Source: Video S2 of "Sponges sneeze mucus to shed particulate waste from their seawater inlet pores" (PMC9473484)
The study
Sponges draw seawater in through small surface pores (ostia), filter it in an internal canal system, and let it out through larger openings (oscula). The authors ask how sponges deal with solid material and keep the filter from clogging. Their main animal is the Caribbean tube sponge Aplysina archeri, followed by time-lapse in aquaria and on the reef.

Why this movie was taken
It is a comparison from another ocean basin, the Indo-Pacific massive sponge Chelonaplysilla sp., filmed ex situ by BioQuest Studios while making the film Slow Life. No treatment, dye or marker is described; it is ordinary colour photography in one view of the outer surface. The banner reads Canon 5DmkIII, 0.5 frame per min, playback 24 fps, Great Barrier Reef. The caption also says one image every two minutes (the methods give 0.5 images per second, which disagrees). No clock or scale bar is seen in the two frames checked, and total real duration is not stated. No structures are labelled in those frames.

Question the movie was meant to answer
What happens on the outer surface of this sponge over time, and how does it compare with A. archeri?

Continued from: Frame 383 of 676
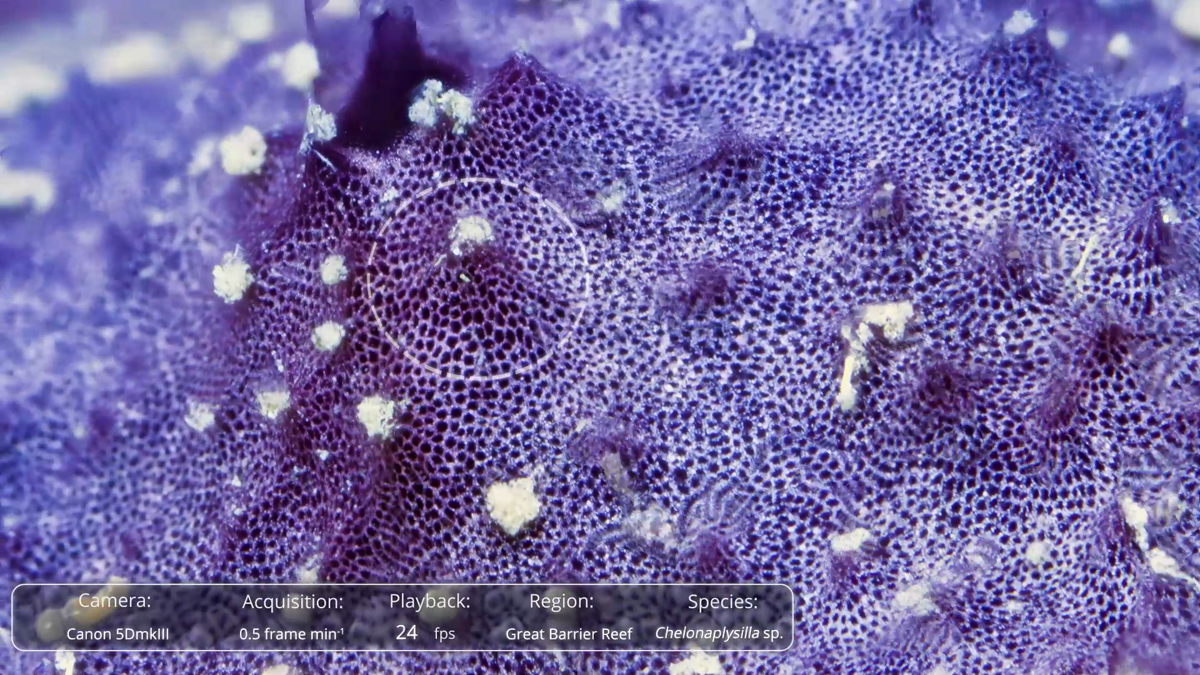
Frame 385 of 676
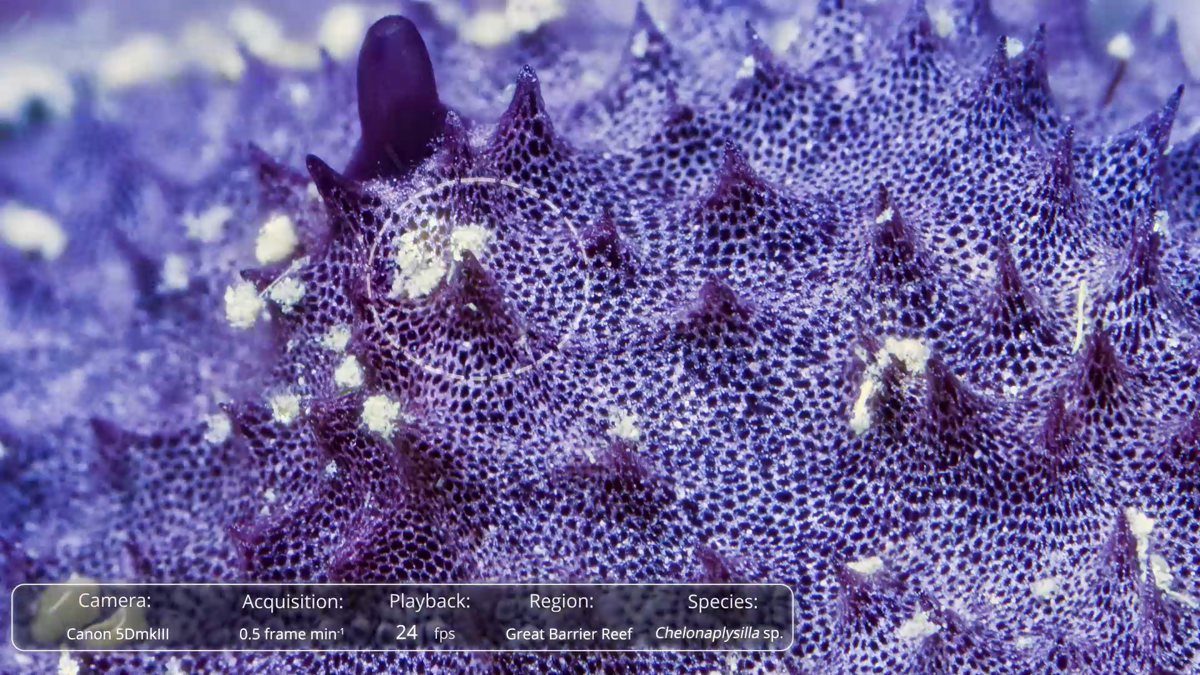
The contraction now reaches its strongest visible state, almost all of it in a single step of about two minutes at the banner's rate. Conules become sharp spines across the slope, and the rear osculum becomes a blunt finger with no visible opening. Pinacocytes have probably tightened the skin around stiff spongin fibres while squeezing the canals, so outflow through this osculum should fall. Surface meshes stay open, and the circled flank, which I said deforms less, now peaks too.

The tightening goes with abrupt movement of waste. The clump at the osculum's base vanishes as a large mass appears in the circle, probably the same raft displaced, though the new mass looks bigger and may include other material. A thread-bearing clump apparently slips off its conule in the same direction, while the small circled clump stays by its peak. A compact ball downslope is gone, leaving open lattice, but shedding cannot be told from displacement. Contraction may therefore loosen mucus's grip unevenly.

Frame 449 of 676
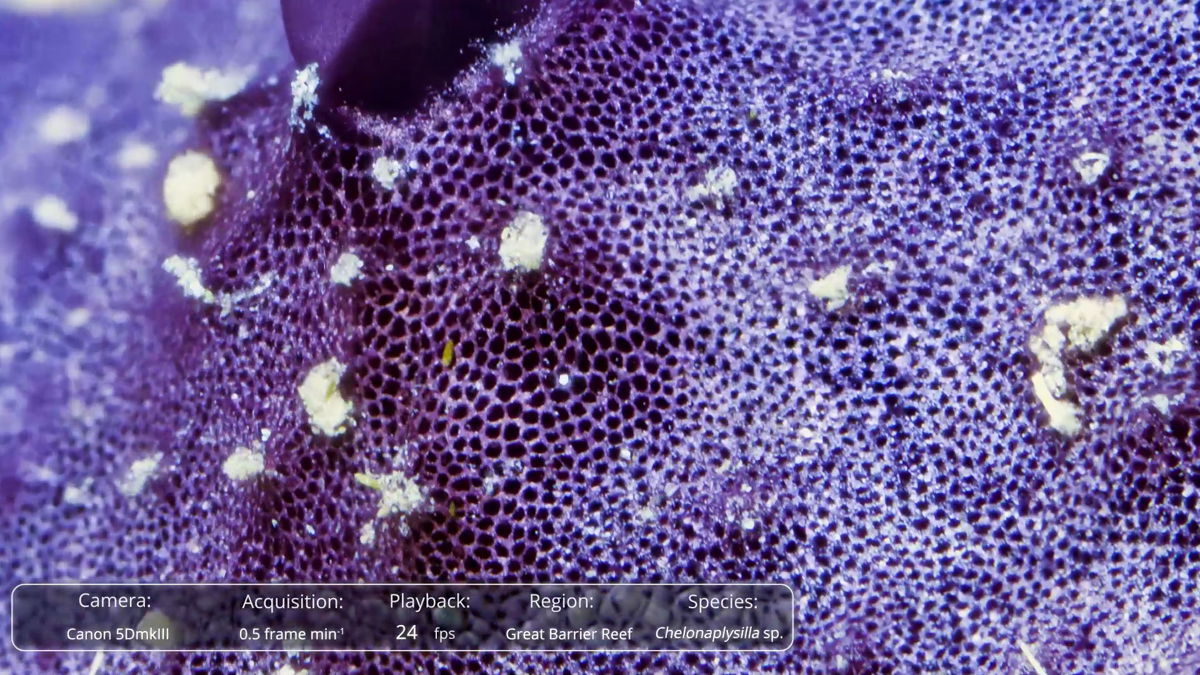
The sponge holds its contraction for about eight minutes, relaxes, sheds much of its gathered waste, then reloads the same collecting point, all within about two hours at the banner's rate. The large mass in the circle is gone within four minutes, while the conules still stand tall. A smaller piece shows briefly on the flank below and is gone four minutes later, so the mass I called a displaced raft was probably already coming away. The far slope relaxes first; the rear osculum is narrowest as it does so and reopens over the next ten minutes or so, probably as pinacocytes release tension and the canals refill.

About 30 minutes in, with the skin fully relaxed, the small circled clump, one ball on the shaded flank and several downslope pieces all disappear within four minutes, while the neighbouring ball and the angular mass stay put. The view jogs at that moment, so a knock or surge of water could have swept off waste that contraction had loosened.

Grains then gather into short strands near the bare conule, fuse within about 45 minutes and tighten into a round ball, while new tufts form at the osculum's base. Mucus is thus probably drawn repeatedly to fixed junctions. The grains' source remains unseen. Greenish rods appear beside some clumps and shift, keeping grazers plausible. The larger meshes at the end reflect closer framing.

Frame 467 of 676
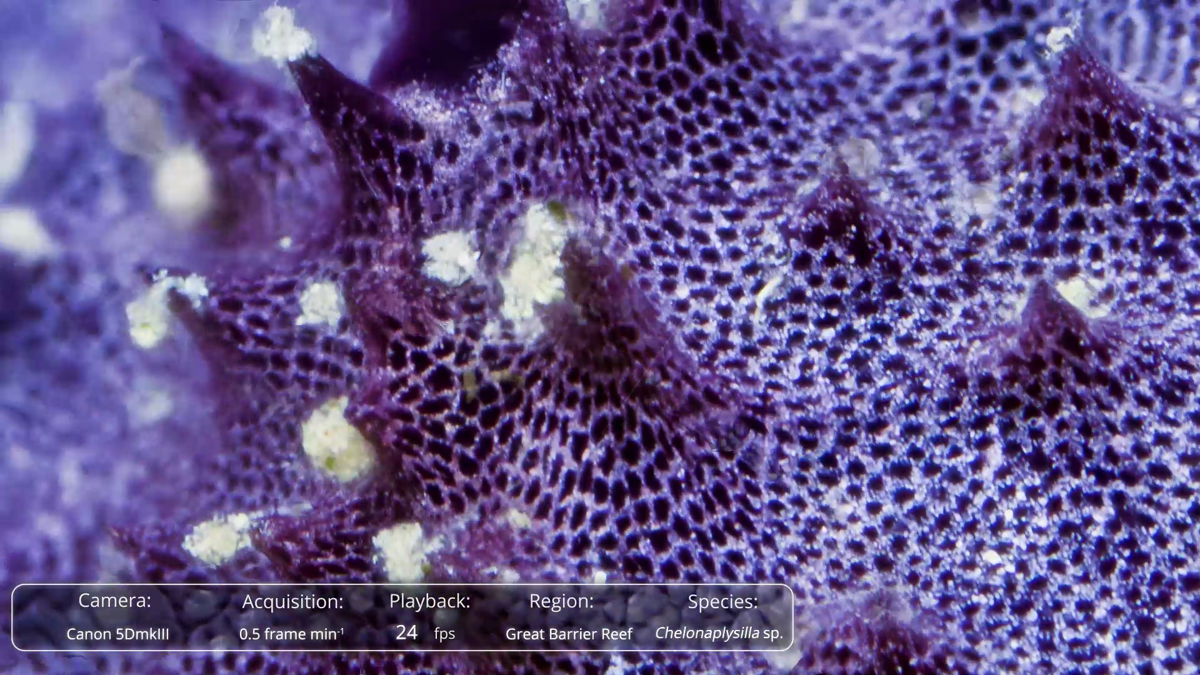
The sponge spends about 24 minutes at the banner's rate gathering waste while relaxed, then contracts across the visible slope within roughly the next 12. The ball on the central conule becomes larger and elongated, probably as mucus draws in more material. Low bumps then rise into sharp spines as pinacocytes tighten the skin around spongin fibres. Meshes stretch toward the peaks but mostly stay open; the osculum is too cropped to judge.

The rising spines reveal that many clumps were collecting on conules: the tuft at the osculum's base rides up on one tip, and a straggling string tightens onto another. Raised tips may hold waste clear of the inlets, where water movement could take it, but no clear bulk shedding follows yet. A small clump below the osculum slides several meshes toward the central mass during the contraction, so contraction also appears to move waste.

One greenish rod barely shifts until the skin contracts, which weakens my grazer reading for it and favours passive debris.

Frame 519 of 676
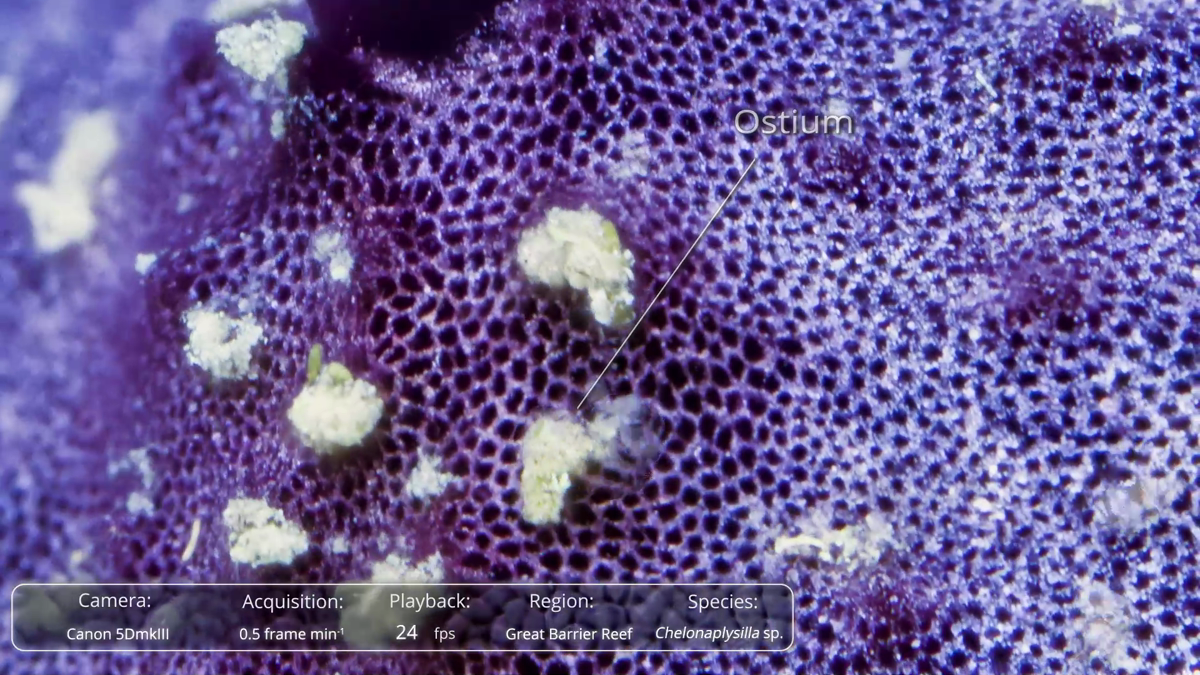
The sponge completes two contraction cycles here, with contracted states about 80 minutes apart at the banner's rate, while collecting waste between them. Conules flatten within the first 12 minutes or so, rise again across the slope and largely sink once more, probably as pinacocytes tighten and release. The "Ostium" label points to a single mesh, so I now read each mesh as one inlet. The ostia near the central conule deform but mostly stay open.

During the relaxed phase, two clumps linked by a thread fuse beside that conule, supporting mucus binding. With the second contraction, a mass trailing filmy strands appears on the previously clean ostia downslope and remains after relaxation, covering several of them. It may have been dragged or dropped there, but its origin is unseen. Contraction can thus move waste onto inlets as well as off them.

Two greenish rods converge on a clump and stay there: reeled-in debris fits, though crawling animals remain possible.

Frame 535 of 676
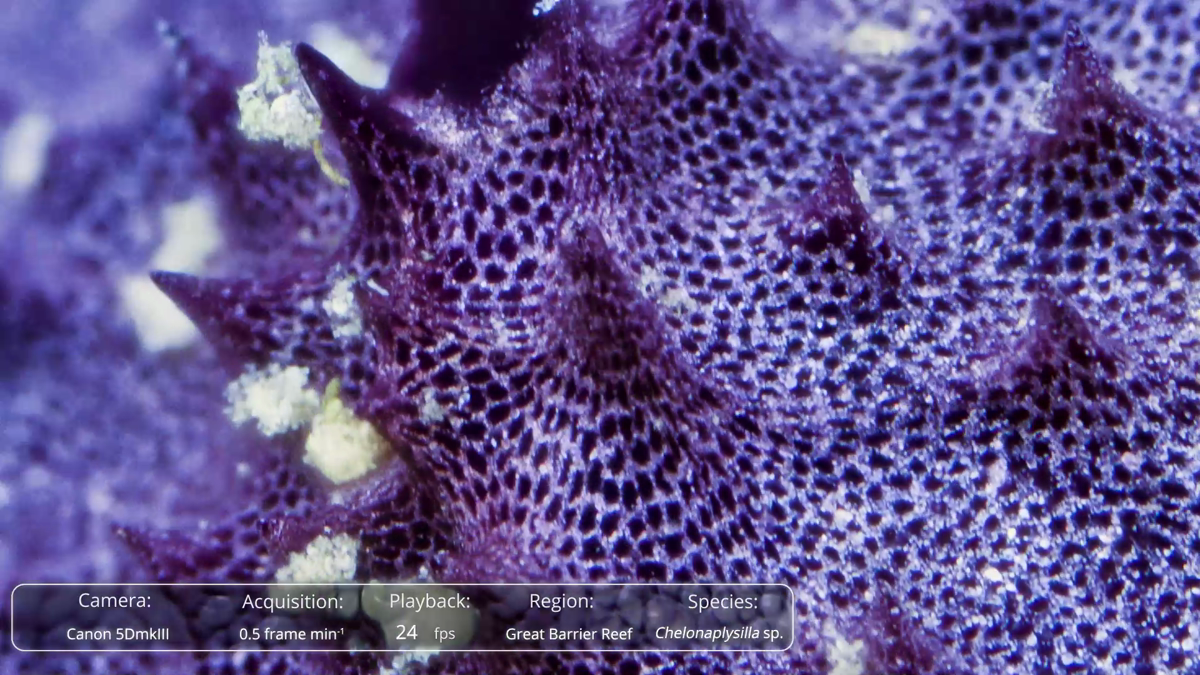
The sponge bundles its waste and then loses that bundle as a contraction takes hold, repeating a pattern seen in several earlier bouts. While the skin is relaxed, for about 24 minutes at the banner's rate, the clump on the central conule stretches toward the mass downslope as that mass's filmy fringe draws in, until they nearly form one string, probably reeled together by mucus. Conules then begin to rise, and within about four more minutes they are tall spines, probably as pinacocytes pull the skin down around the spongin fibres.

By then the whole string is gone, leaving the central conule bare and the previously covered ostia open, stretched toward its tip. No matching mass appears nearby, so shedding is likely, though its departure is unseen and water movement may have helped. The material I described as dropped onto inlets was thus only a temporary cover.

Release is selective: the ball on the neighbouring flank and the clump by the osculum remain. Greenish rods stay stuck to that ball throughout, favouring trapped debris over grazers.

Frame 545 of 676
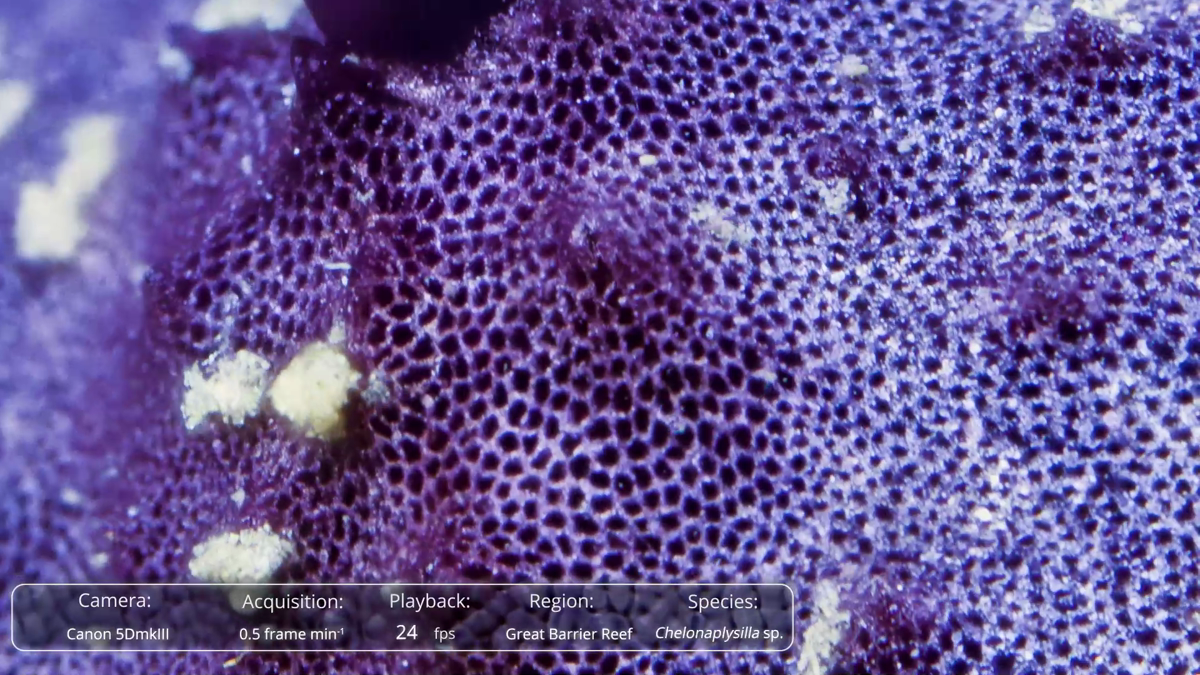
The sponge sheds more waste while still contracted, then relaxes quickly. Within about four minutes at the banner's rate, the clump beside the osculum, which I noted had survived, is gone with its trailing thread while the conules still stand tall. A pale mass appears briefly at the upslope edge, possibly detached waste in transit, though its source is unknown. Release can thus lag behind the spines' rise, perhaps as water movement tugs loosened mucus free.

Over the next six minutes, the conules sink and the ostia round out across the slope, probably as pinacocytes release tension and the canals refill. Little changes afterward. The ball and its neighbouring clump stay on the flank. A small piece upslope of them leaves its place during relaxation, and a faint grain trail now leads toward the neighbouring clump, so mucus may have reeled it in. The greenish rods disappear from the ball too, weakening my case for firmly trapped debris; they may have detached, crawled off or become hidden.

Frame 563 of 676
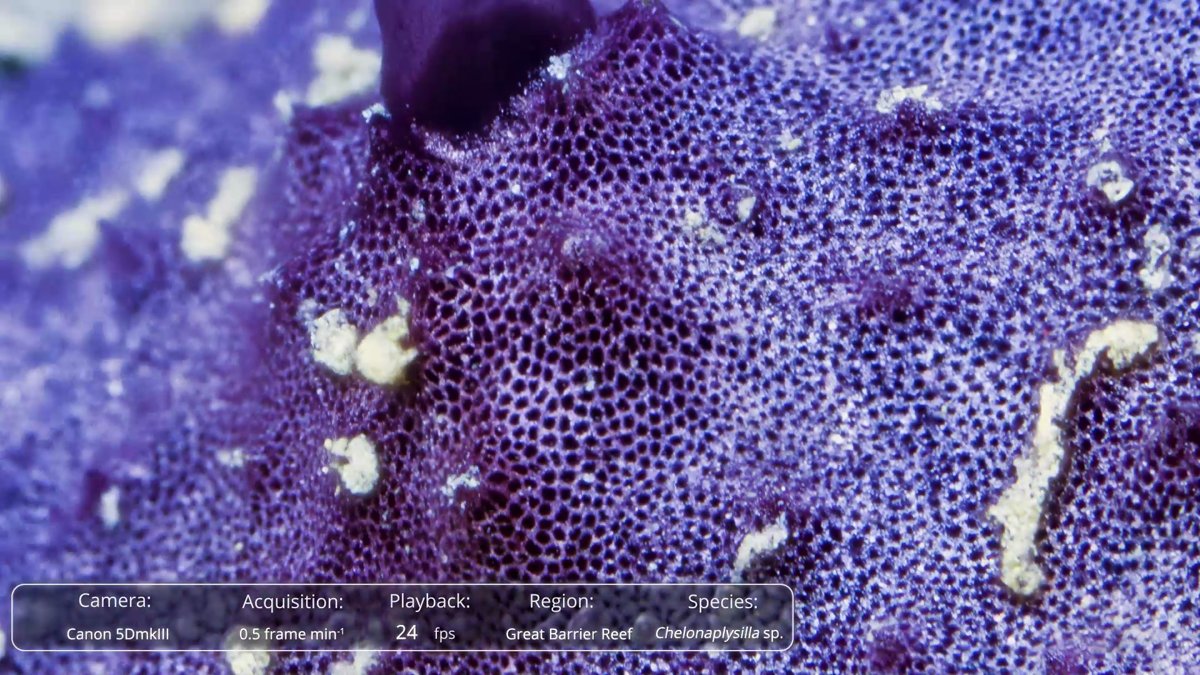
The sponge spends this relaxed stretch, about 36 minutes at the banner's rate, repacking and holding its waste. Conules stay low, ostia open and the osculum broad, so local gathering continues between contractions. Beside the persistent ball on the flank, a small fuzzy tuft is drawn against it within roughly the first 6 to 12 minutes and then stays as a firm projection. The grain trail above the neighbouring clump shortens and bunches, while the two masses press together without fully merging. Mucus is probably reeling these pieces in, perhaps helped by crawling pinacocytes. The clump farther down the flank becomes more compact, and the small piece near the upslope conule rounds up.

A pale rod on the ridge pivots, then a small clump occupies its place, which fits debris being bound, though a moving animal is not excluded.

The wider framing reveals a long, cohesive string downslope that was previously out of view, so large loads still remain after the last contraction. No clear bulk shedding occurs.

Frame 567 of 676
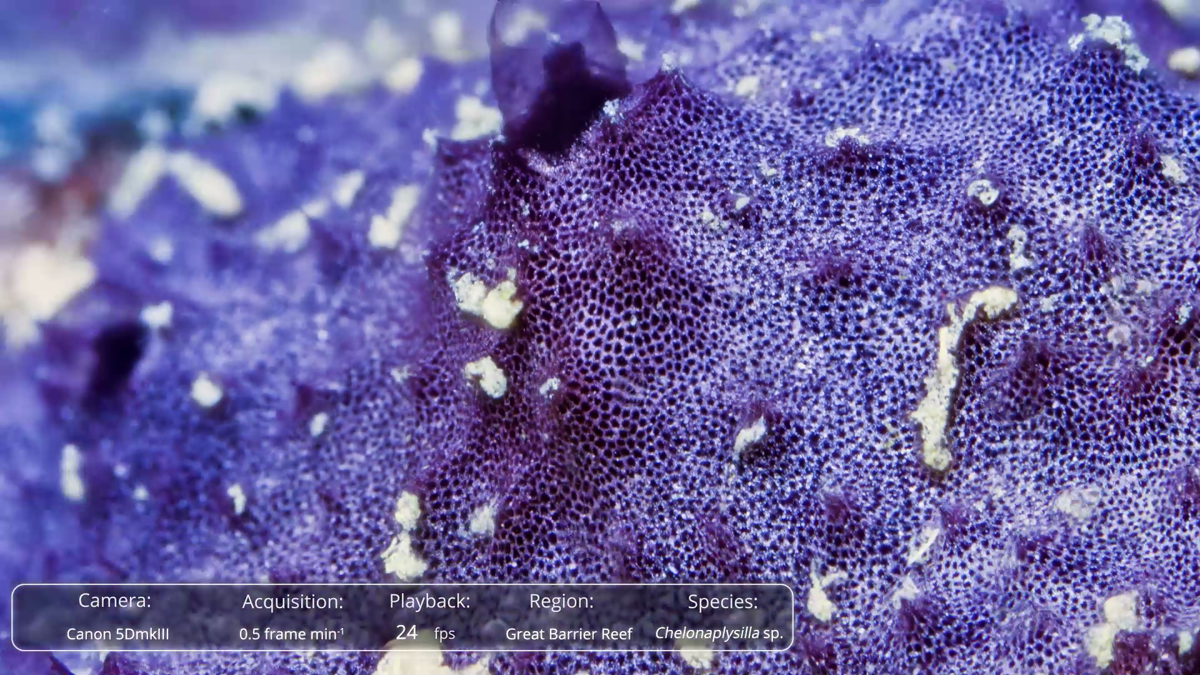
The sponge stays largely relaxed and holds its gathered waste in place for these roughly eight minutes at the banner's rate. The joined clumps on the flank, the compact clump below them and the long downslope string all keep their shapes and their positions relative to neighbouring conules, as expected if mucus binds and anchors them. The ostia stay open and conules low. At the end, though, the rear osculum's outline doubles and its mouth looks about a tenth smaller than the wider framing alone would make it, so a new bout may just be starting.

The wider view shows that waste bundles are spread over much of the surface, many beside or on conules, with largely open lattice between them. That supports many local collecting points working in parallel, rather than one route to a single exit, and leaves most inlets free to draw water. It also limits my earlier shedding notes: clearing the patch around the central conule did not clear the whole sponge. A dark opening on the far flank is probably another osculum, though blur leaves this uncertain.

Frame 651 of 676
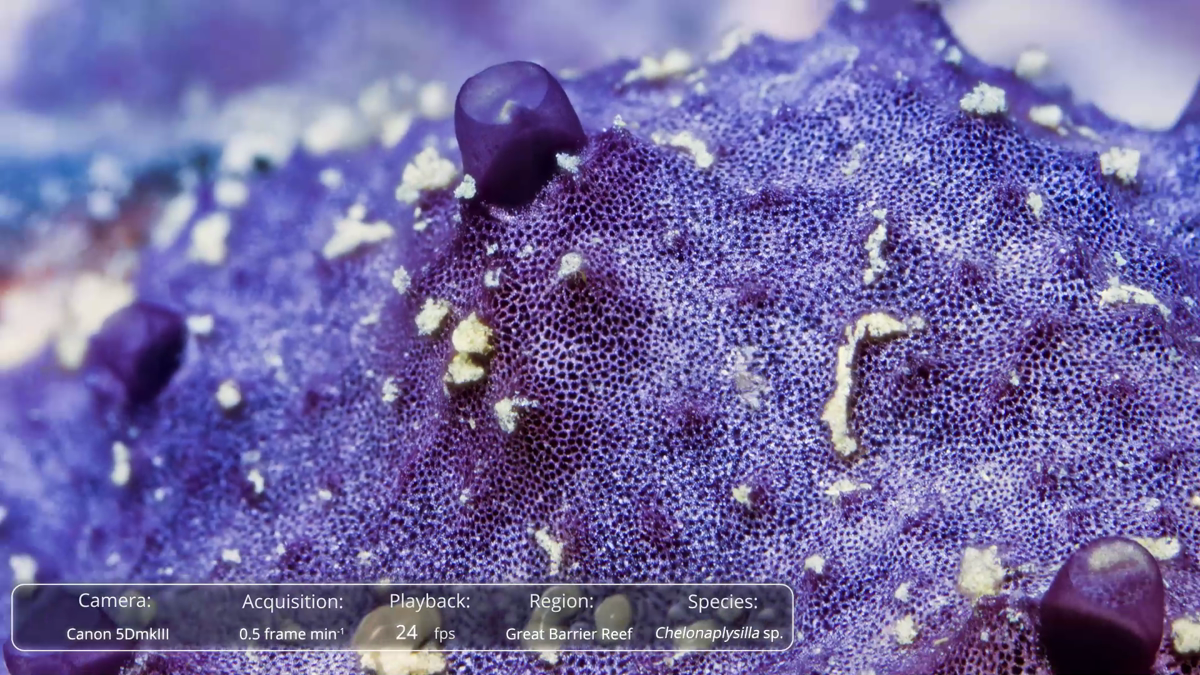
The sponge contracts twice while it reloads and sorts its waste, over nearly three hours at the banner's rate. The first bout starts at once and the second about 90 minutes in. Conules rise across the slope, and the rear osculum's dark mouth shrinks to about a third; after the second bout it takes some 20 minutes to regain its full size, probably as pinacocytes ease and the canals refill.

The bouts rearrange the flank. A two-lobed clump there is gone within about four minutes, as the first bout begins, and is probably shed. As that bout relaxes, one neighbour parts from the persistent ball and stays apart, so the "joined" clumps I described were only loosely in contact. The lower clump creeps closer between bouts and is pressed against the ball in the second, where it remains. The long string and many other pieces ride out both bouts, so release stays selective.

Meanwhile the central conule, left bare by the earlier contraction, collects fine grains into a loose tuft that later tightens into a small ball, and tufts build on both sides of the osculum's base. Renewed gathering at these sites supports fixed collecting points, probably fed by mucus drawn over the pinacocyte skin. The far-flank opening is now clearly an erect osculum.

